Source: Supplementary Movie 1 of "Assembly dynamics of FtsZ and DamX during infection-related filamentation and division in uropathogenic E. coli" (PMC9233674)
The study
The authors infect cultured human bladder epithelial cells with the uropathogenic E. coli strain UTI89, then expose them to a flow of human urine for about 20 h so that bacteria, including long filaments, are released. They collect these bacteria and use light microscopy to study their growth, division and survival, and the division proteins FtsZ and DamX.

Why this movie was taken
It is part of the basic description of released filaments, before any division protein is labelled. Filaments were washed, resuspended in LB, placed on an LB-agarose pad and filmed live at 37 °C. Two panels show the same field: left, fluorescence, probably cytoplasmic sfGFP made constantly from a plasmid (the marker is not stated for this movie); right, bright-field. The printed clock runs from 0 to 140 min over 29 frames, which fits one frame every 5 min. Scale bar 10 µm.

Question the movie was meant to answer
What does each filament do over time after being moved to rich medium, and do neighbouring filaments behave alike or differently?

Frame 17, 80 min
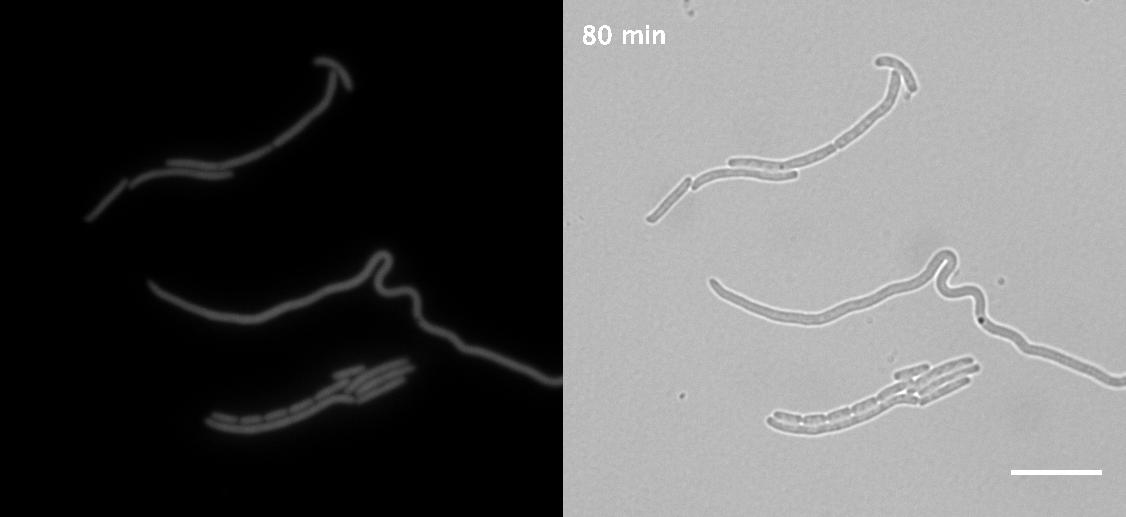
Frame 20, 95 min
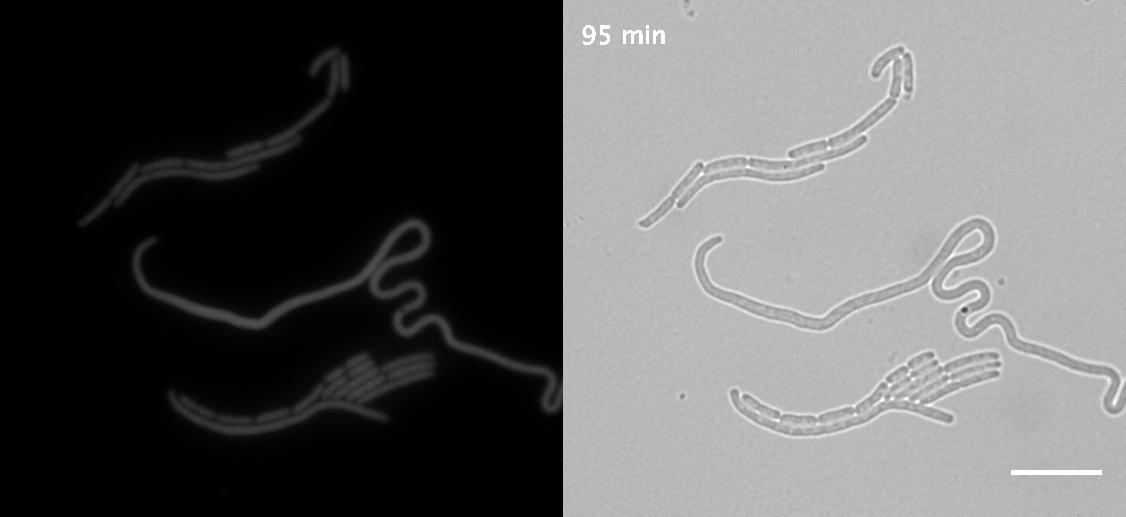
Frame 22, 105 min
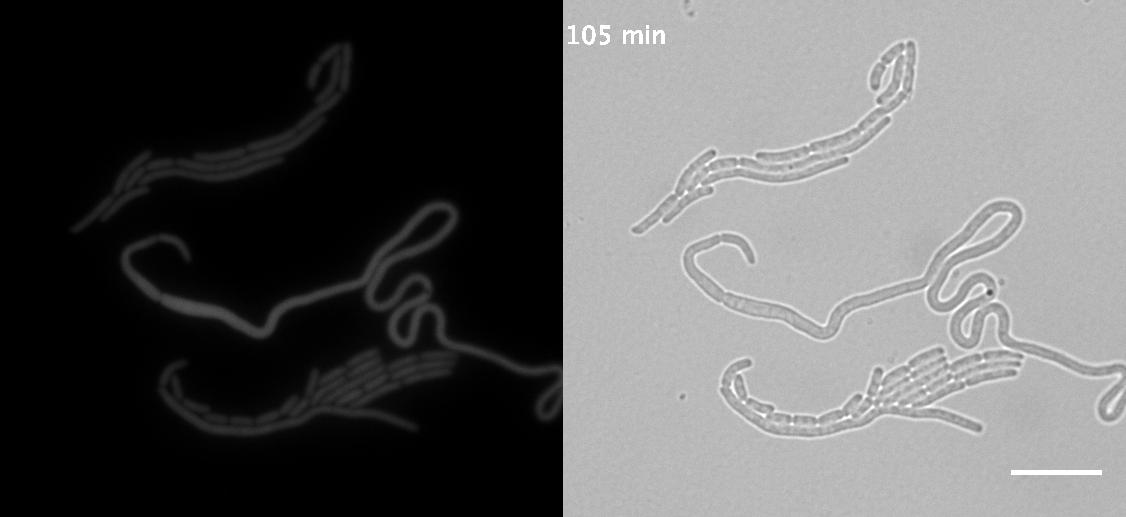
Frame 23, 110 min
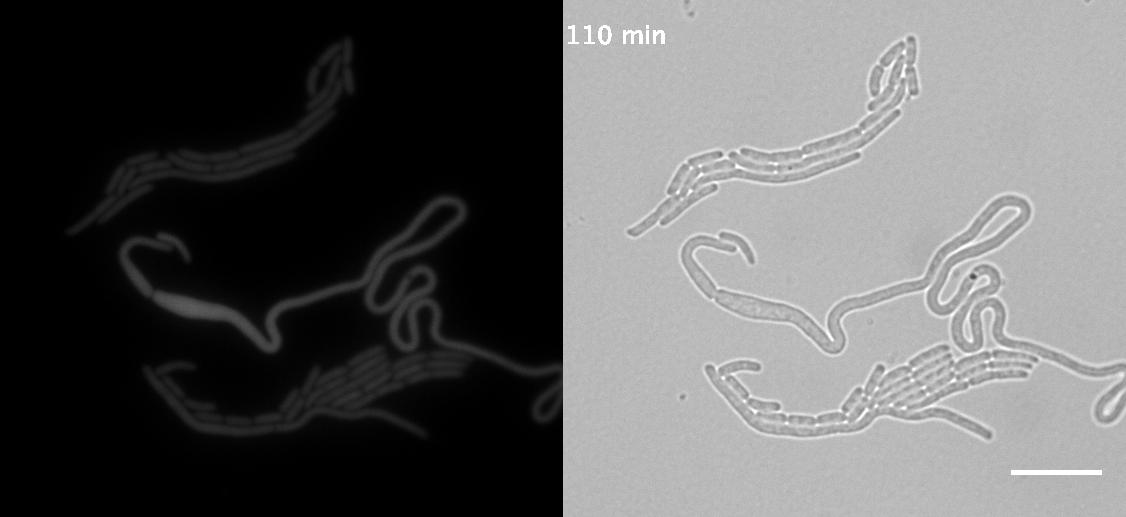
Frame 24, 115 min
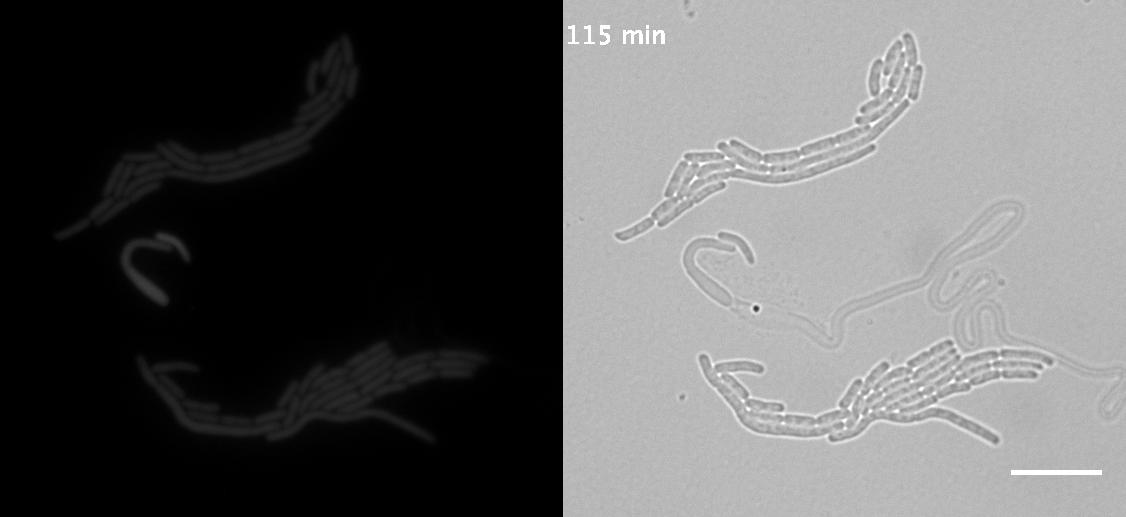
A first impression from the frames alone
Cell width loosens locally before a septum is visible, and the same stretch later bursts. Seen: the outer arm is slightly wider by about 95 min, a fluorescence break appears inside the wide stretch at 105 min, a spindle about twice the thin-arm width forms by 110 min, and this stretch is debris at 115 min. Known: turgor is shared through one continuous cytoplasm, so local swelling points to a local wall difference. Inference: side-wall width control (elongasome or MreB, peptidoglycan crosslinking) may fail first in a filament re-entering division, with new septal synthesis adding to a weak wall. The order runs against the simple idea that a faulty septum starts the bulge, although a Z-ring could have been present before any visible break.

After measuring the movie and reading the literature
Recovering bacterial filament swells locally, then bursts there
One long bladder-infection E. coli filament, moved to rich medium, slowly grew fat in a single stretch about 15 minutes before any dividing wall could be seen there, and then emptied, most likely through that stretch.

What cannot be tested comes first. No FtsZ, MreB or wall label exists for this filament, frames are 5 min apart, and the full sequence was seen in one filament. Its cause is therefore open.

The order the first reader described is real. I straightened the outer arm and compared it with a stretch past the bend. The arm started thinner; one region overtook the reference at 90 min and reached 2.16 against 1.17 µm at 110 min. Fluorescence summed across the filament, which blur does not inflate, rose from 0.77 to 2.11 times the reference. Bright-field edges agreed.

No septum showed there until 105 min: the local signal stayed within 1% of its surroundings through 100 min, then fell to 0.85 and 0.78. A similar measure found shallow constrictions in the reverting neighbour well before separation. An unconstricted Z-ring would still be missed. The swelling peaks 3-4 µm from the septum and spans both sides.

At 115 min the filament is a ghost. A dark body carried since the start has left its place, and one lies in the former swelling. Outflow through a rupture there is the simplest inference. Two other septa in this filament formed without swelling.

The full sequence repeats in 0 of 4 independent movies. In Movie 3, a segment widened from 1.09 to 2.82 µm between 105 and 140 min, and its abutting segment reached 2.4-2.9 µm, while packed neighbours stayed at a median of 0.73-0.81 µm. By eye, these were clearly wide before the gap between them was clear. They did not clearly lyse. Another filament there became a ghost without swelling. Swelling is thus neither needed for lysis nor quickly followed by it in every case. Movies 4, 5 and 7 showed none by eye.

A local side-wall weakness fits best (about 60%), because shared turgor should widen a uniform filament evenly. A hidden division site is a serious rival (about 30%): the paper's own Figs 3 and 7 show Z-rings and wall-synthesis rings at many places along filaments. Naming MreB or crosslinking goes beyond the data.

The paper reports growth then bursting. Figs 1, 2, 3 and 7, the supplementary text and the passages searched do not describe the swelling. The nearest paper opened, on saccharin, already reports filaments that swell, bulge and lyse while still forming Z-rings. What is left is a drug-free-looking case in one recovering UPEC filament: real and well measured, but a new case of a known kind.

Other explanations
1. Hidden division site first (about 30%): FtsZ and septal wall turnover already present before constriction. For: septum lies in the widened stretch; the paper's Fig. 3 and Movie 7 show many Z-rings in filaments not yet dividing, and Fig. 7 shows ring-like wall-synthesis sites in filaments, with no obvious constriction by eye in the bright-field of 7b. Against: peak is 3-4 µm off; other septa did not swell; Movie 7's ring-bearing filament showed no swelling by eye. Not excluded.
2. Mechanical load from buckling at the bend (about 6%). For: bend sharpens as swelling grows. Against: tighter loops show no comparable widening by eye; the bend is not the widest point.
3. Prophage, toxin or drug carry-over (about 3%). For: sudden lysis; selection drugs on the pad were not checked. Against: other filaments in the same field reverted normally. Untested.
4. Defocus, lift-off, saturation, scaling (under 1%): against it are the line integral, bright field, stable reference and unsaturated values (maximum 92 at 110 min).

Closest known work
PMC12081710 (passages opened), nearest: saccharin-treated E. coli filament, swell in the central section, then grow membrane bulges and lyse to ghosts; FtsZ rings still form. Same: filament, local swelling, lysis, division rings present. Differs: chemical treatment, laboratory strain. Left as new: a swelling-then-burst sequence in one infection-derived UPEC filament recovering in rich medium, with measured lead over the visible septum.
PMC9233674 (source, passages opened): same event, growth then lysis; no swelling found.
PMC11410268 (passages opened): UPEC filaments and macrophages; no local pre-lysis swelling in passages returned.
PMC7082316, PMC12528386 (abstract openings only): beta-lactam filamentation then lysis; whole-cell widening and envelope stress.
PMC4981707, PMC9714745 (openings only): UPEC filamentation and reversal; openings do not mention this.
Established knowledge, not re-read: bulging before lysis under cell-wall antibiotics is classical.

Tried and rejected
Defocus, lift-off, saturation and bleaching: rejected. FWHM peak at x~0.1 at 110 min is overlap with the pinched-off tip cell. Frame 19's traced contour missed about 2 µm of tip; 2.1 µm added, so its x is approximate. First dot tracking hit a panel border; redone. Upper-filament widths of about 2 µm after 75 min are side-by-side daughters; its dips were not linked by a tracker. Movie 3's last fluorescence frame matches its first (mean difference 2.4 versus 27.6 to the preceding frame), so its fluorescence was not used. Movie 3 widths depend on a bright-field threshold and hand-placed points. Absence in Movies 4, 5 and 7 was judged by eye on sampled frames.

